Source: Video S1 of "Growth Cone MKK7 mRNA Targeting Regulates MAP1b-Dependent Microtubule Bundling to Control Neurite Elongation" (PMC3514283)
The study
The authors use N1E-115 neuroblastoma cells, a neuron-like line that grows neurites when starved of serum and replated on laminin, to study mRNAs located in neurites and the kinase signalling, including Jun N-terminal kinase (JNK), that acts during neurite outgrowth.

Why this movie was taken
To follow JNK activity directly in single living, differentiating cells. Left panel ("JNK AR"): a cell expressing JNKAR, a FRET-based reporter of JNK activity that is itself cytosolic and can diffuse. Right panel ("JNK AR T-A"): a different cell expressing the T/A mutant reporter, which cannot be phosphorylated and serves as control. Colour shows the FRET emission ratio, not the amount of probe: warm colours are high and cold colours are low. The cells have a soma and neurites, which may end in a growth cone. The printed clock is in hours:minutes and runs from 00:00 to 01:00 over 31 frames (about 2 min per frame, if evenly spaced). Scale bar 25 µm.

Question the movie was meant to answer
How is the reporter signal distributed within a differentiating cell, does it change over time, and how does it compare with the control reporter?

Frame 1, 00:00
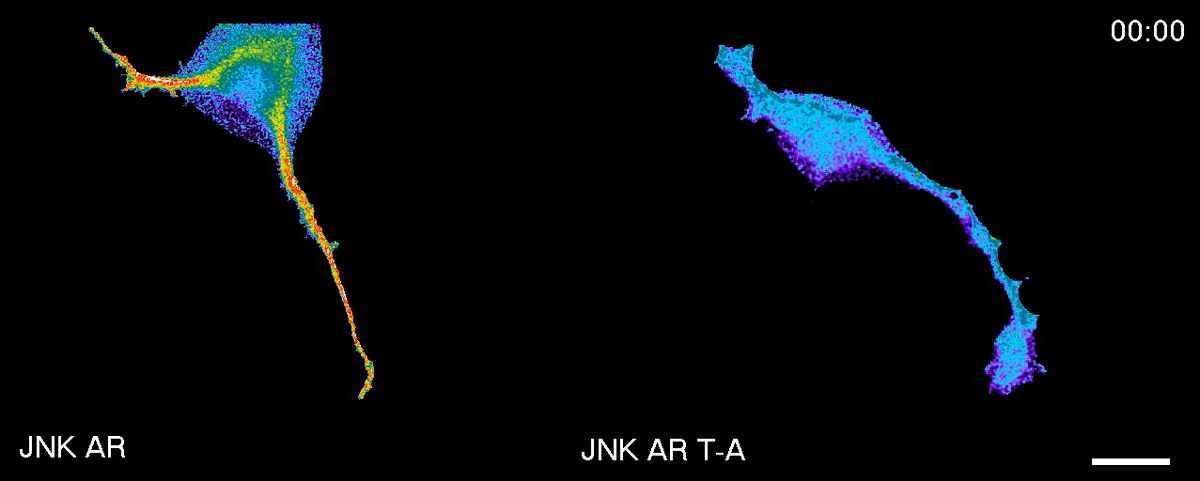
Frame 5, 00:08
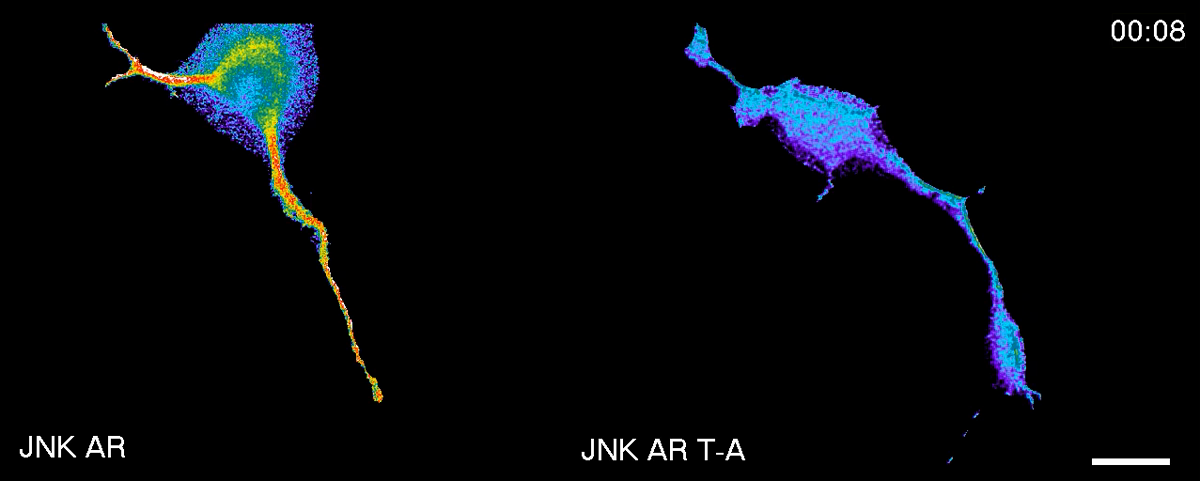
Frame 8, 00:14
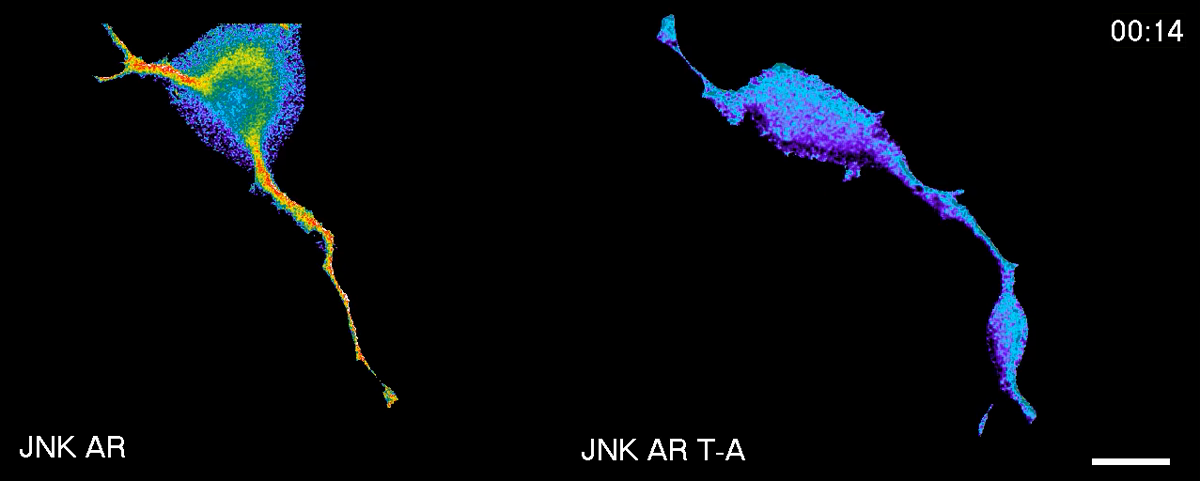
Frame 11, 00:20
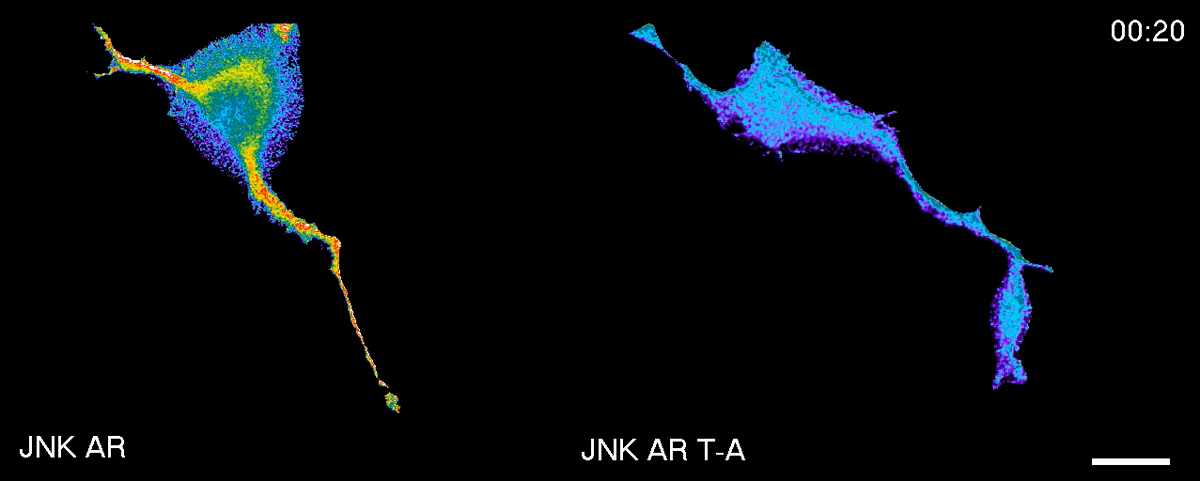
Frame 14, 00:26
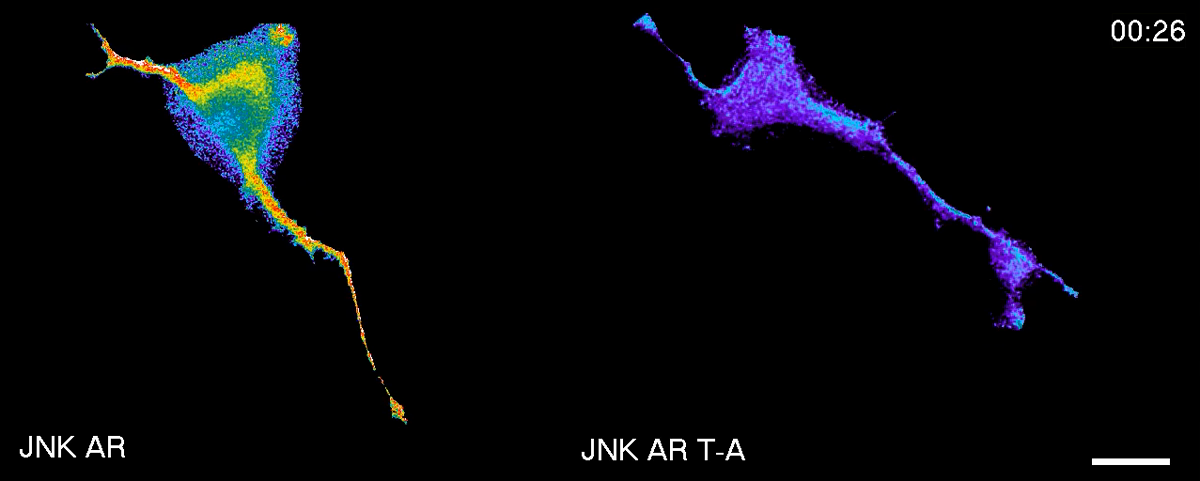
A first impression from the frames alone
JNKAR ratio falls as a step at the neurite neck, with a plateau along the neurite instead of a smooth decay. Frames: the ratio stays high along most of each thick shaft, then falls to soma-arc values within a short distance at the base, throughout the hour. The low soma margin and low fine side spurs are also thin, so the ratio does not simply track local thickness. Established: a soluble probe phosphorylated at one site and reset elsewhere should give a graded decay. Inference: a plateau with a step suggests kinase distributed along the shaft together with strong phosphatase activity or restricted exchange at the neck, making the neurite a signalling compartment. Saturating colour bins could exaggerate both the plateau and the step.

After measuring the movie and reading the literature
Neurite signal fades inside soma, not at neck
In one cell the JNK reporter reads high along one neurite and near the base of a second, but in all 31 frames its fall toward the cell body was centred inside the cell body and was gradual in nearly all of them, so the movie does not show a barrier at the neck.

What the barrier claim needs first: raw channels, confocal sections, photobleaching across the neck, and kinase or phosphatase inhibition. None is available. What can be tested is the shape of the displayed signal in one JNKAR cell with two neurites and one T/A cell.

JNK signalling could be made along a neurite and kept there, or leak into the soma with a diffusing reporter. The first reader saw a plateau and a step at the neck, and inferred a compartment.

Enrichment is there. Both JNKAR neurites read warmer than the soma in 31 of 31 frames; the T/A neurite in none. The plateau holds in one of two neurites: the lower shaft is equally warm near the neck and 40-55 µm out in 30 of 31 frames, while the left neurite cools distally in 28 of 31.

The step at the neck is not there. The fall is centred on the soma side in 31 of 31 frames at both necks. Along the midline it lies about 13 µm inside and takes 11-13 µm. That path crosses the nuclear region, so I also followed the cytoplasm: the half-way point is then 8-9 µm inside and the ramp takes 18-25 µm. A painted neck step came back at 0 µm with a 0.4 µm width. Contrast also roughly halves over the hour.

Does this rule out a compartment? No. A simple diffusion model disfavours long-range spread, and the paper's confocal pMKK7 line scan rises near the interface and stays high for tens of micrometres. Both favour local signalling. But the same model fits badly if activity ends at the neck, and falls of similar size occur inside the soma where there is no neck. T/A soma edges are cold too, and the YFP panel has a bright, blurred soma. Optical mixing is a likely contributor, not a shown one.

The source paper already reports JNKAR activity throughout the neurite but not in the soma, absent with T/A, and a sharp loss of pMKK7 at the base. Its mean neurite/soma ratio is only about 1.04 over 15 cells. It attributes the mismatch with antibody patterns to probe diffusion and plots no JNKAR profile.

Verdict: a known neurite enrichment. The remaining addition is a graded, soma-side fall measured in one cell; its cause is untested, and the neck barrier is unsupported.

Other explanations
1) The claim: kinase along the shaft plus strong phosphatase or restricted exchange at the neck (true neck barrier about 7%). For: flat proximal lower shaft; a freely exchanging probe should place its gradient on the narrow side; 1D models with 20-40 µm decay fit poorly (rms 0.064-0.072); pMKK7 boundary in Fig. 2B. Against: fall is before the neck 31/31 at both necks and graded; left neurite has no plateau; models with activity ending at the neck fit poorly at every length (0.057-0.072). The kinase-along-the-shaft part alone is plausible and is the paper's own view.
2) Short-range reaction balance or slow/tethered probe, activity reaching into the soma cone, no barrier (about 12%). For: best model has activity from -13 µm and 2-4 µm decay (rms 0.027-0.028). Against: that fit used the midline, which crosses the nuclear region; the cytoplasmic route is wider (18-25 µm) and was not modelled; mobility unmeasured; paper calls the probe rapidly diffusing. Model assumes circular sections, linear colour, no optical mixing.
3) Mostly ratio artefact: background, bleed-through, misregistration, focus (about 12%). For: shared cold edges, one-sided white fringe, no raw channels. Against: T/A flat across its neck (0/31 above 0.1), paper's n=15 comparison.
4) Clipped colours make plateau and step: rejected for the first 20 µm; may contribute distally.

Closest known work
PMC3514283 (source, opened): nearest. Same cells, probe and movie; reports neurite-wide JNKAR activity absent from soma, and sharp base loss for pMKK7/pJNK T183. Left as new: only the measured JNKAR profile (graded, soma side) in one cell.
PMC8418531 (opened): background and noise division create false ratio gradients at thin edges; discusses widefield out-of-focus light. Different biosensors and cells.
PMC2517613 (opened): diffusion of a biosensor blurs the activity map and can be corrected; Src at lipid rafts, not neurites.
PMC5908195 (opened): theory of kinase gradients set by cell size and shape; no reporter or neck data.
PMC2258314 (abstract opening only, not opened): JIP1 localises to one neurite in cortical neurons; not a JNK activity profile.
Ten searches found no paper measuring a JNKAR step at a neurite neck; the search covers titles and abstracts only.

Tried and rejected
A first neck definition (radius below 2.6 µm) was unstable, 24-53 µm from the soma centre across JNKAR frames; replaced by the radius breakpoint. The midline passes the nuclear region, so I traced the cytoplasmic arc and re-aligned it to the same neck; this moved the half-rise from about -13 to -8/-9 µm and widened it. Route tracing favours warm pixels, a bias toward a smaller fall. Clipping and colour nonlinearity rejected as cause of the proximal plateau. Logistic fits to T/A mostly select 'step' (28/31) but in scattered places on a flat 0.20-0.25 profile; a no-step synthetic also gives a meaningless centre with amplitude 0.01. Some left-neurite fits are poor (width up to 80 µm). The Fig. 3E YFP panel could only be viewed. A check returned nothing and was rerun.

